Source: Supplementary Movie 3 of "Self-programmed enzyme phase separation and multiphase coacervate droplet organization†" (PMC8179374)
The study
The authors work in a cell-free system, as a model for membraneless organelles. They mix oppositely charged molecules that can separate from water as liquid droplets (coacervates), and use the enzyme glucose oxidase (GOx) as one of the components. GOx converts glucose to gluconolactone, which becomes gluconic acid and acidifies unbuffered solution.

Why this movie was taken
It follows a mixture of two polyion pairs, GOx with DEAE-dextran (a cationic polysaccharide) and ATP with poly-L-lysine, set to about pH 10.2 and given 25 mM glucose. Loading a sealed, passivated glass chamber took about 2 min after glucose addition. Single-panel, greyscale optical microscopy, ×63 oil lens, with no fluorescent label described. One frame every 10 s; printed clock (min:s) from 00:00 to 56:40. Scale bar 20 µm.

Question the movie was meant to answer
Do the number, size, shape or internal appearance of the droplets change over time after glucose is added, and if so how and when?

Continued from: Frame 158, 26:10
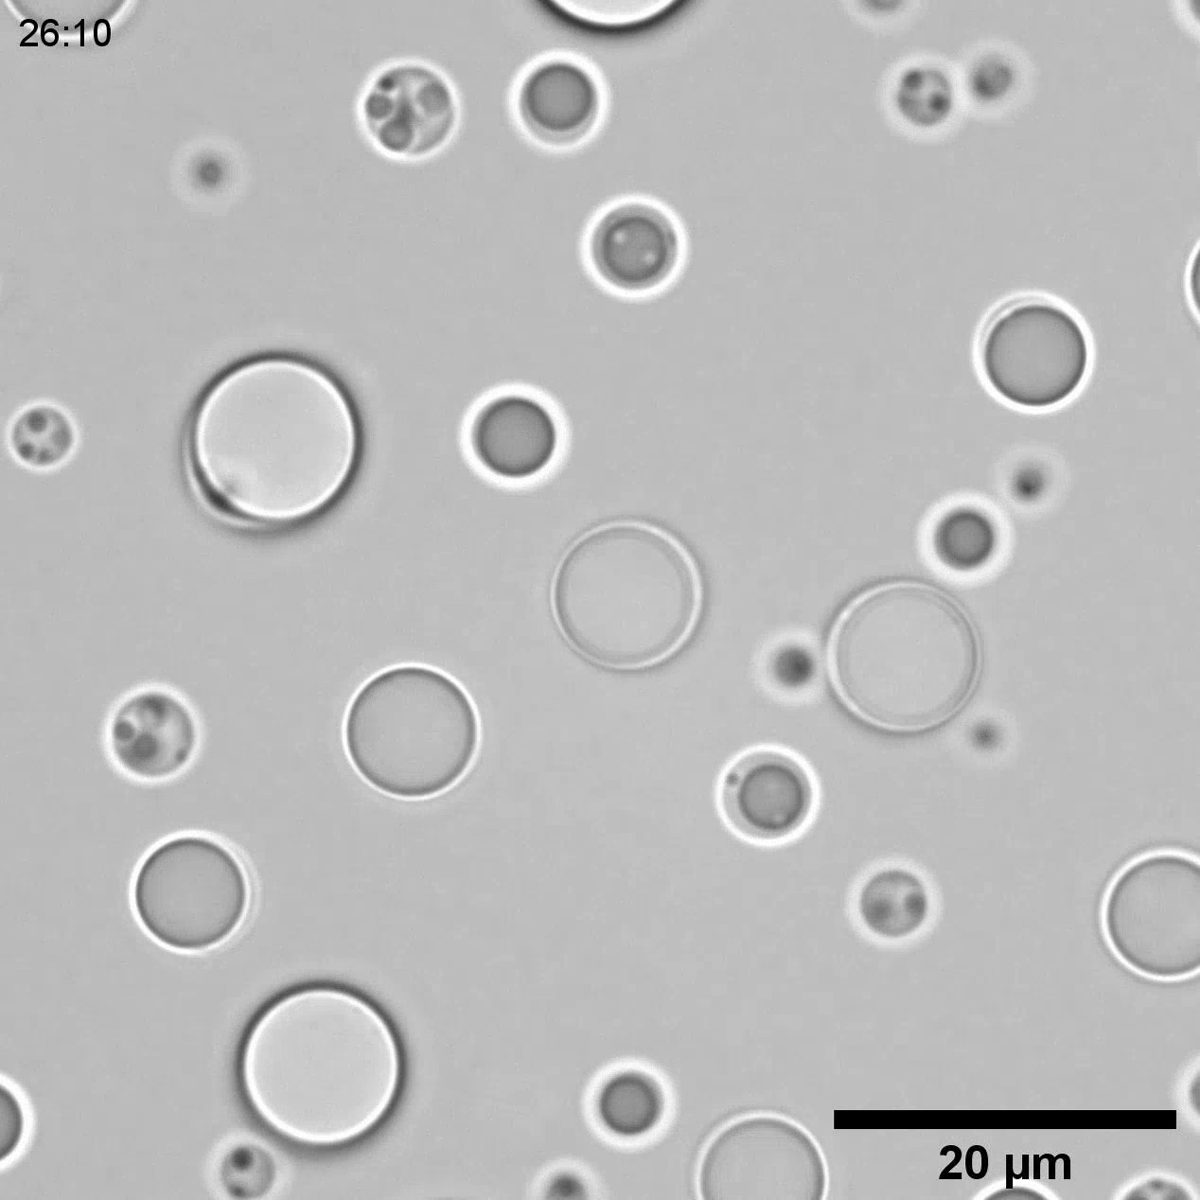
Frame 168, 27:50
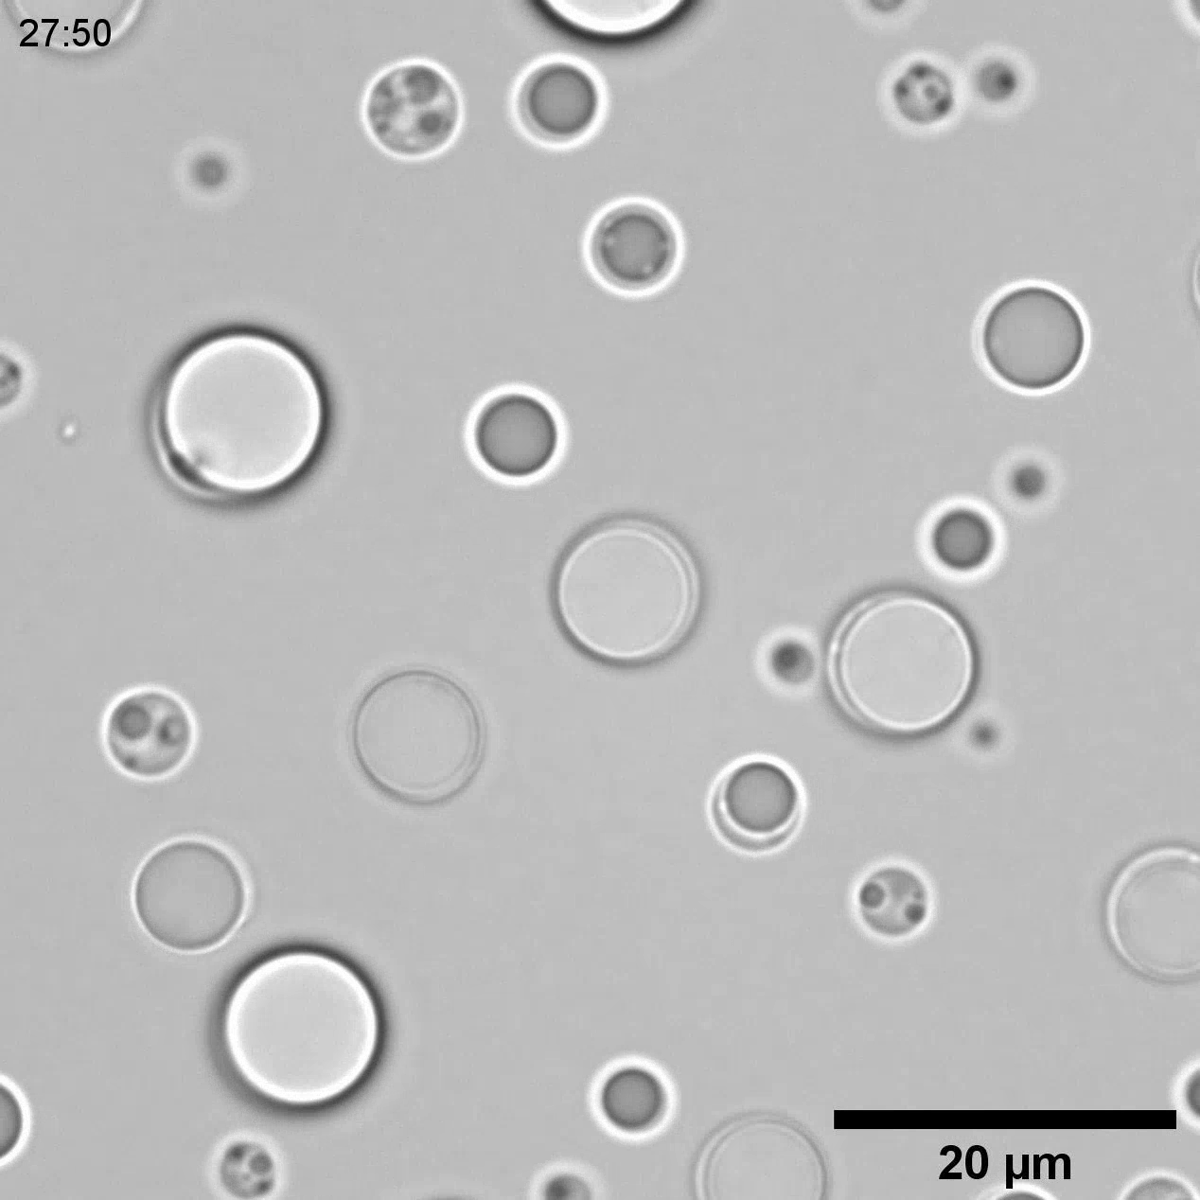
The two-liquid system keeps rearranging internally, with no resolved fusion between large droplets and no dissolution. The core–shell droplet below centre shows this best. Its small inclusion moves from the upper left to the underside by 26:40, then can no longer be picked out from 27:00. By 27:50 the core sits against the upper edge and the shell is thickest below. The inclusion may finally have joined the core after more than five minutes in the shell, but it could be hidden above or below it. Core size cannot decide, because so small a body would widen a roughly 4.3 µm core by well under 1%.

The left compartmented droplet now shows one larger inclusion and smaller ones instead of several similar bodies, so inclusions may be fusing, though rotation and focus have misled me here before. The newly merged droplet drifts a few micrometres at constant size, carrying its rim body unchanged at the lower left, so this wetting arrangement is stable. The brightening or fading of large droplets again follows focus, not pH.

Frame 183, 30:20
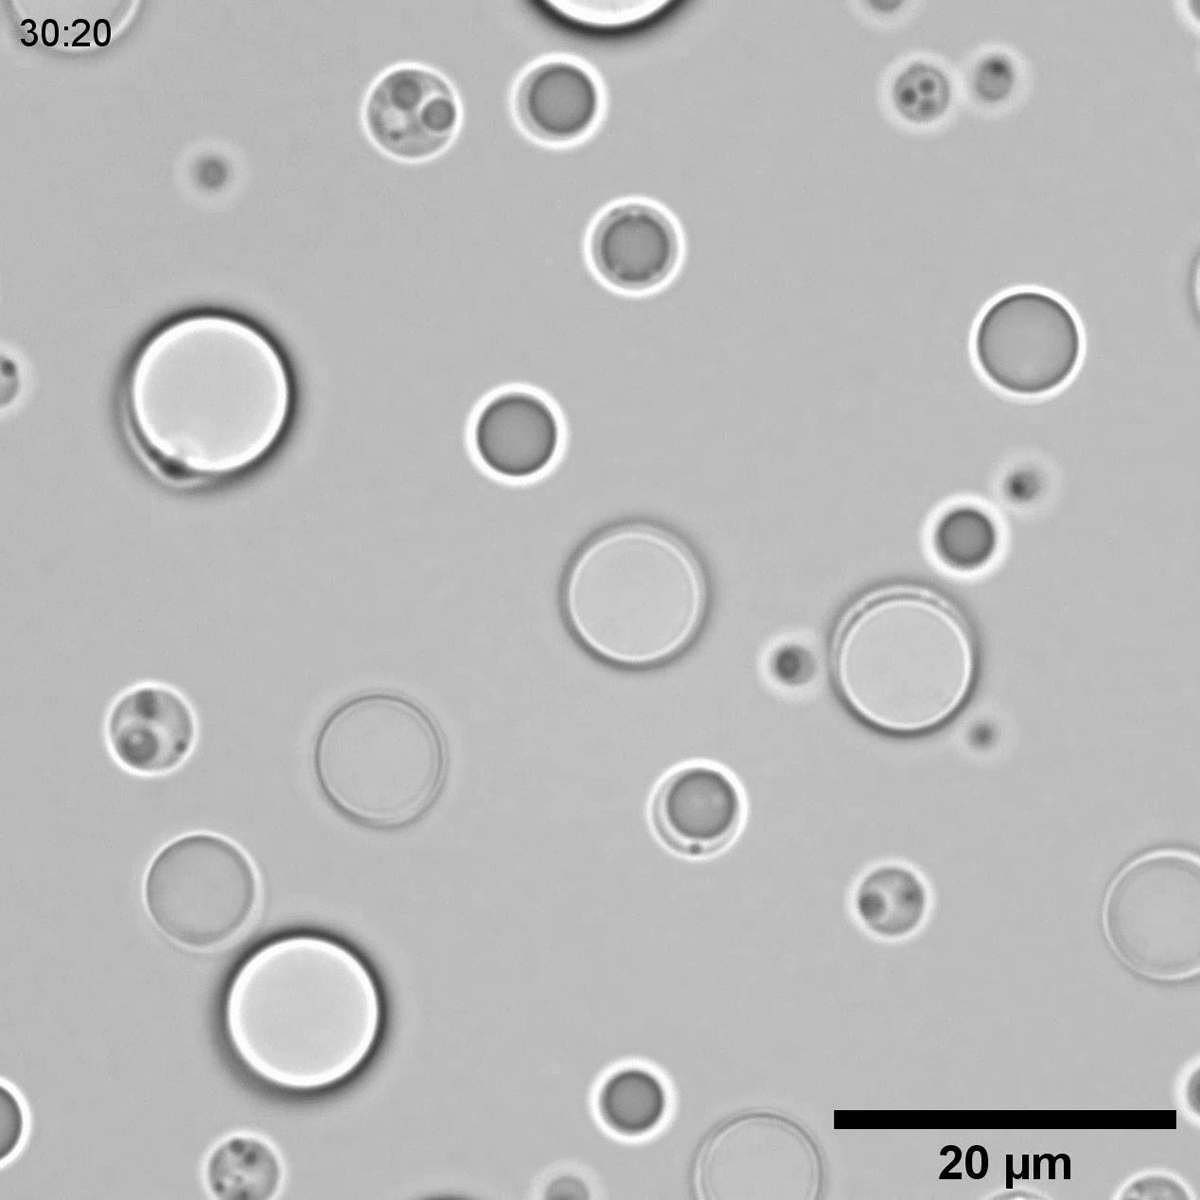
The pale liquid keeps dense inclusions mobile and apart for many minutes, so full sorting is slow. In the core–shell droplet below centre, a small dense body shows again at the left of the shell by 28:40 and sits at its underside by 30:20. It is most simply the inclusion I lost at 27:00, so my suggestion that it had joined the core was probably wrong; it was more likely hidden by the core, which would make its separate existence about nine minutes long.

The left and upper compartmented droplets each show one conspicuous inclusion beside others, consistent with slow internal fusion, though rotation could contribute. The lower-left compartmented droplet widens from about 3.3 to 4.2 µm within one 10-s interval, at 29:30, roughly doubling its volume, and then holds more inclusions at a steady size. That is most simply fusion with a similar-sized compartmented partner, whose arrival was not seen, perhaps because it came from above or from beyond the field edge.

On the large right-hand droplet, the pale crescent moves from the left side to the top, as a fluid coat can. Large dense droplets neither merge nor measurably change size.

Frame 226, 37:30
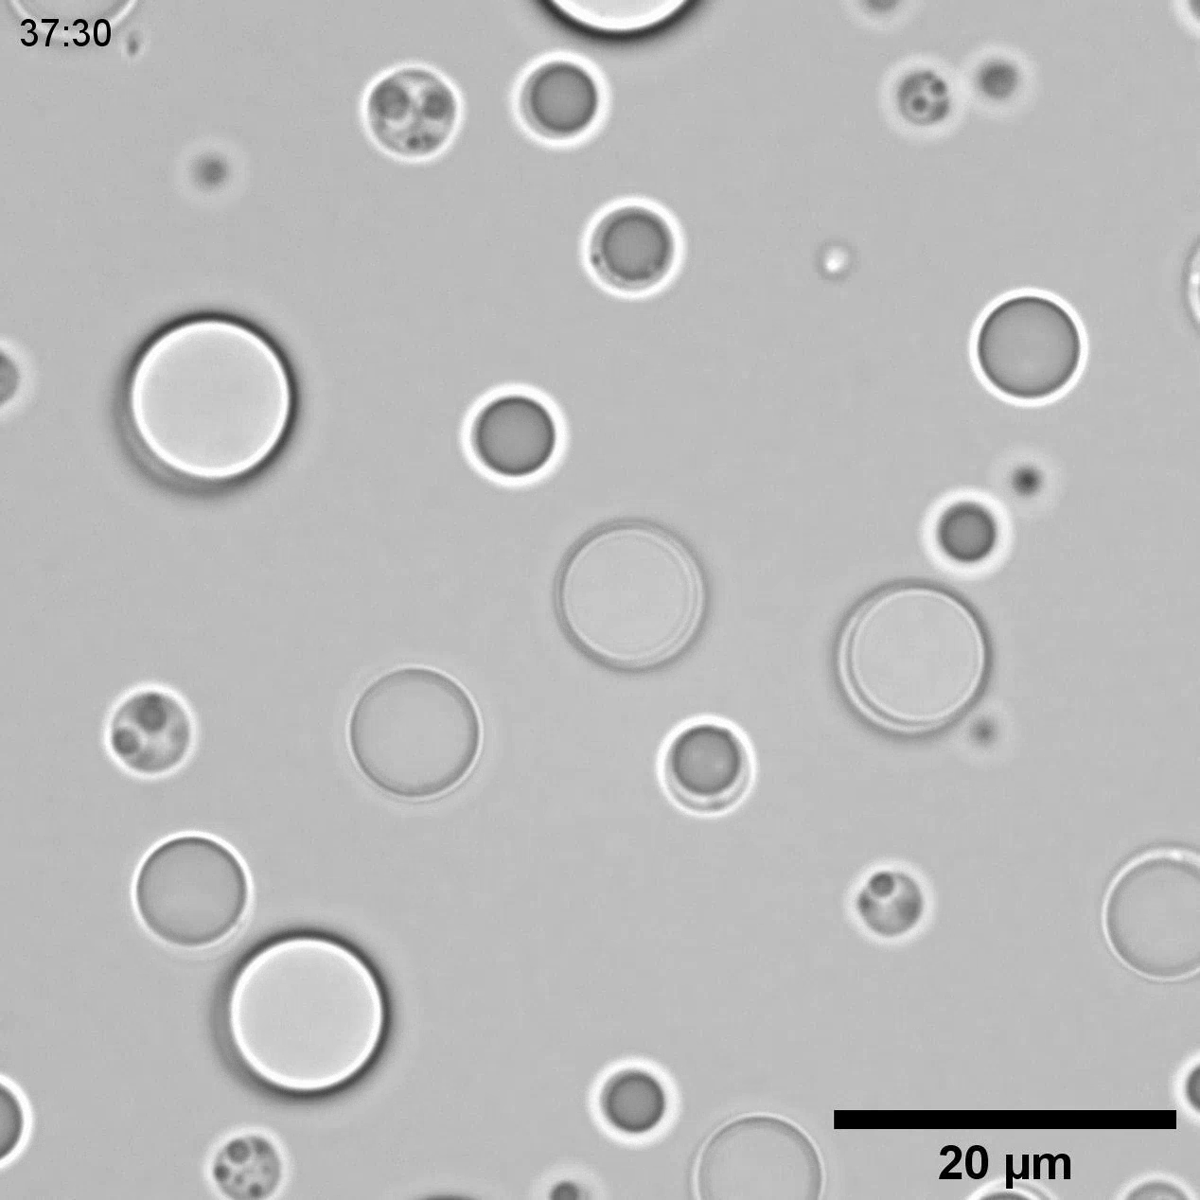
Capture by the pale phase still reorganises lenses and shells while no large dense droplets fuse. The clearest case is at the large right-hand droplet. A small droplet that has sat beside it for many minutes shows its own dark core and pale matrix at 35:10, docks at 35:20, and is gone at 35:30, leaving the host's pale crescent thicker on that side. A body so small would widen the host by only about 1%, so its dense size cannot confirm the capture, but the docking and the crescent do support it. The crescent, first at the top, had already moved round to the lower left by then, so it is mobile.

On the large left droplet, the dark-centred rim body moves between the lower left and underside until about 34:10, shrinks to a small dark spot from 34:20, and is gone by 35:10, leaving a soft crescent through 37:30. The trapped dense inclusion has probably joined its host while its pale liquid spread along the surface, though rotation above or below the droplet could hide it.

Below centre, the shell turns around its core, and a small dense inclusion stays visible at its underside until about 33:00; two small bodies show beside the core at 35:30, and one lies underneath again at 37:30, so dense material still has not joined the core. Compartmented droplets still hold several inclusions, and steady sizes give no sign of dissolution.

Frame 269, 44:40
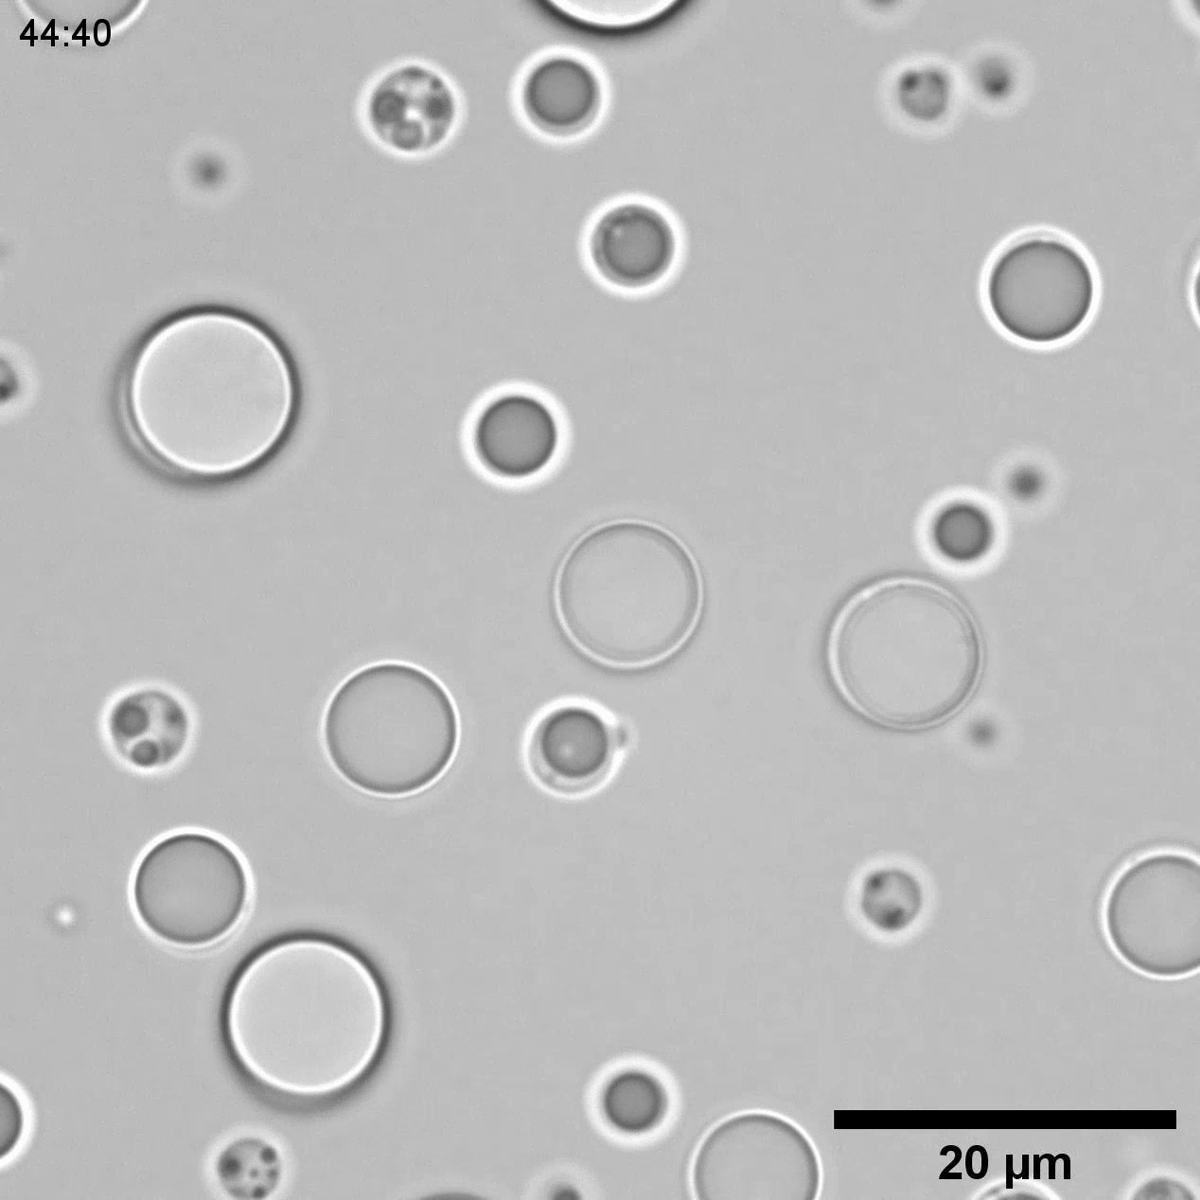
Coarsening has nearly stalled, while the two liquids inside each droplet keep moving. No large dense droplets fuse in these seven minutes and their diameters hold, so neither acid-driven dissolution nor new condensation is evident. Most droplets barely drift, probably because they rest on the glass, so encounters are rare. The pale shells also persist, whereas in a companion movie of the same mixture with 100 mM glucose they have gone by about 31 min; here the smaller acid dose has probably stayed within what the polymers and ATP can buffer, though pH is not measured.

The core–shell droplet below centre is an exception, drifting about 8 µm left. Its shell swings around the core, and a small dense inclusion is seen at the left from 38:10 to about 39:50, at the upper left around 41:00 and underneath by 43:30. It has most simply survived unmerged, although a later arrival could look the same. A small compartmented droplet approaches from about 44:10, and by 44:40 it is docked outside the shell.

The upper-right dense droplet shows a pale crescent underneath at 39:50 and on top by 44:40, so pale liquid wets this one too. Compartmented droplets still hold several inclusions, so internal sorting remains incomplete.

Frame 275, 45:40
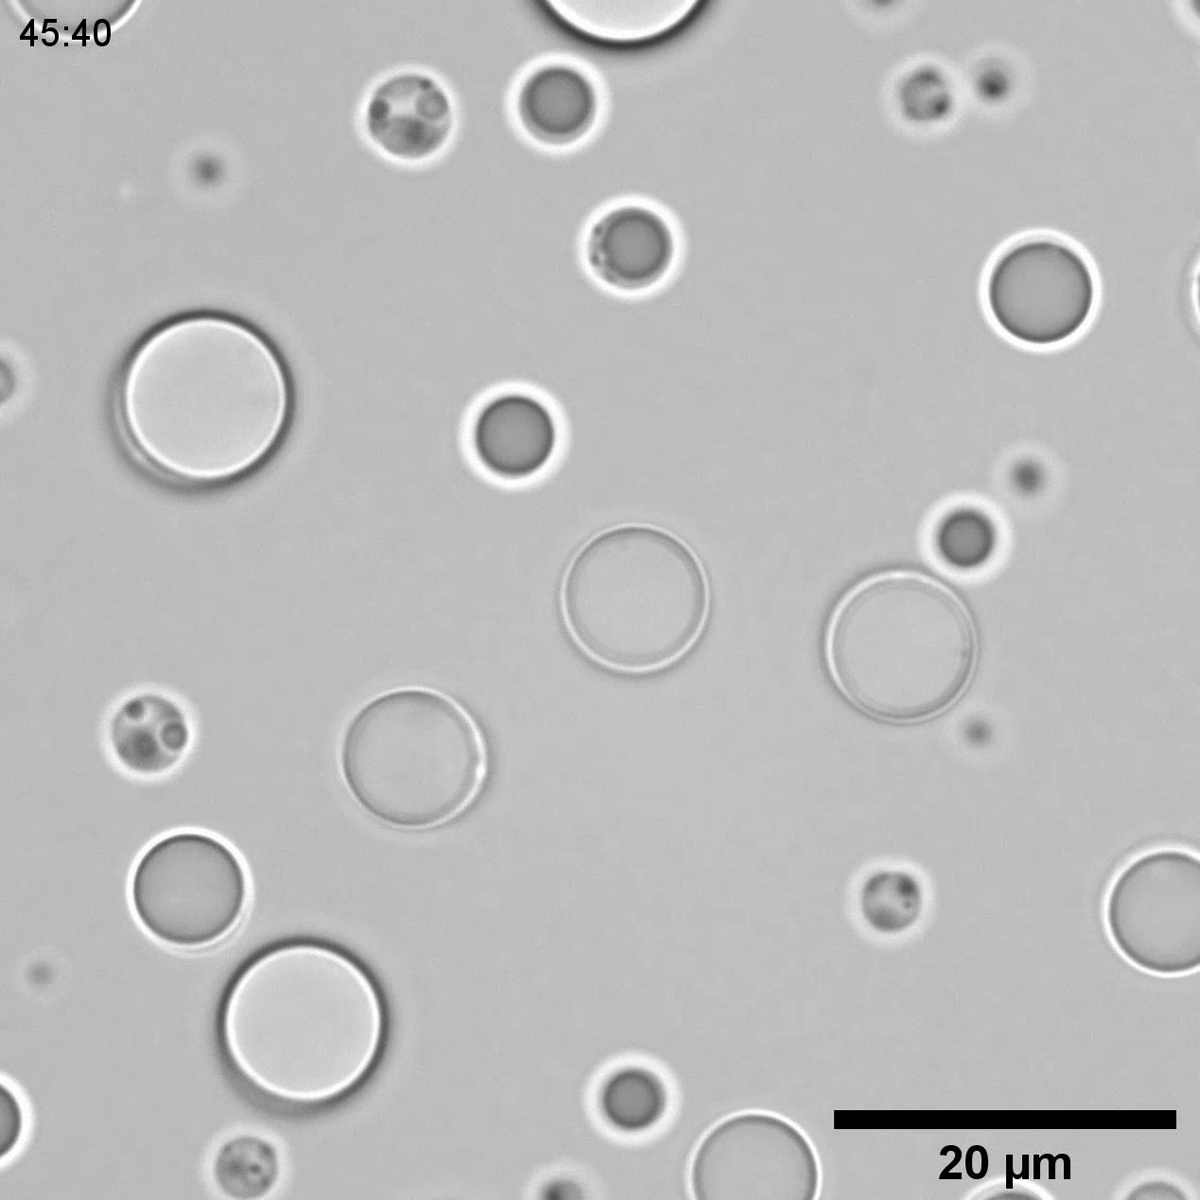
A core–shell droplet has fused with a large, dense droplet, so both liquids still flow and each joins its own kind. At 44:50 the body docked outside the shell is gone and extra small inclusions appear within, supporting capture. The core–shell droplet then drifts left and touches the roughly 7.5 µm neighbour at 45:20; by 45:30 they are one. The new dense body is about 8 µm wide, as expected if the 4.2 µm core merged with it, while the pale liquid remains as a crescent on the side where the partner arrived.

This core joined within about 10 s of visible contact, although small inclusions stayed unmerged for many minutes. At contact the core faced the host through the shell's thin side, with the thick side turned away, so probably little pale film had to drain. Coarsening is therefore limited by encounters more than by stiffening. Other dense droplets keep their sizes, so there is still no sign of dissolution.

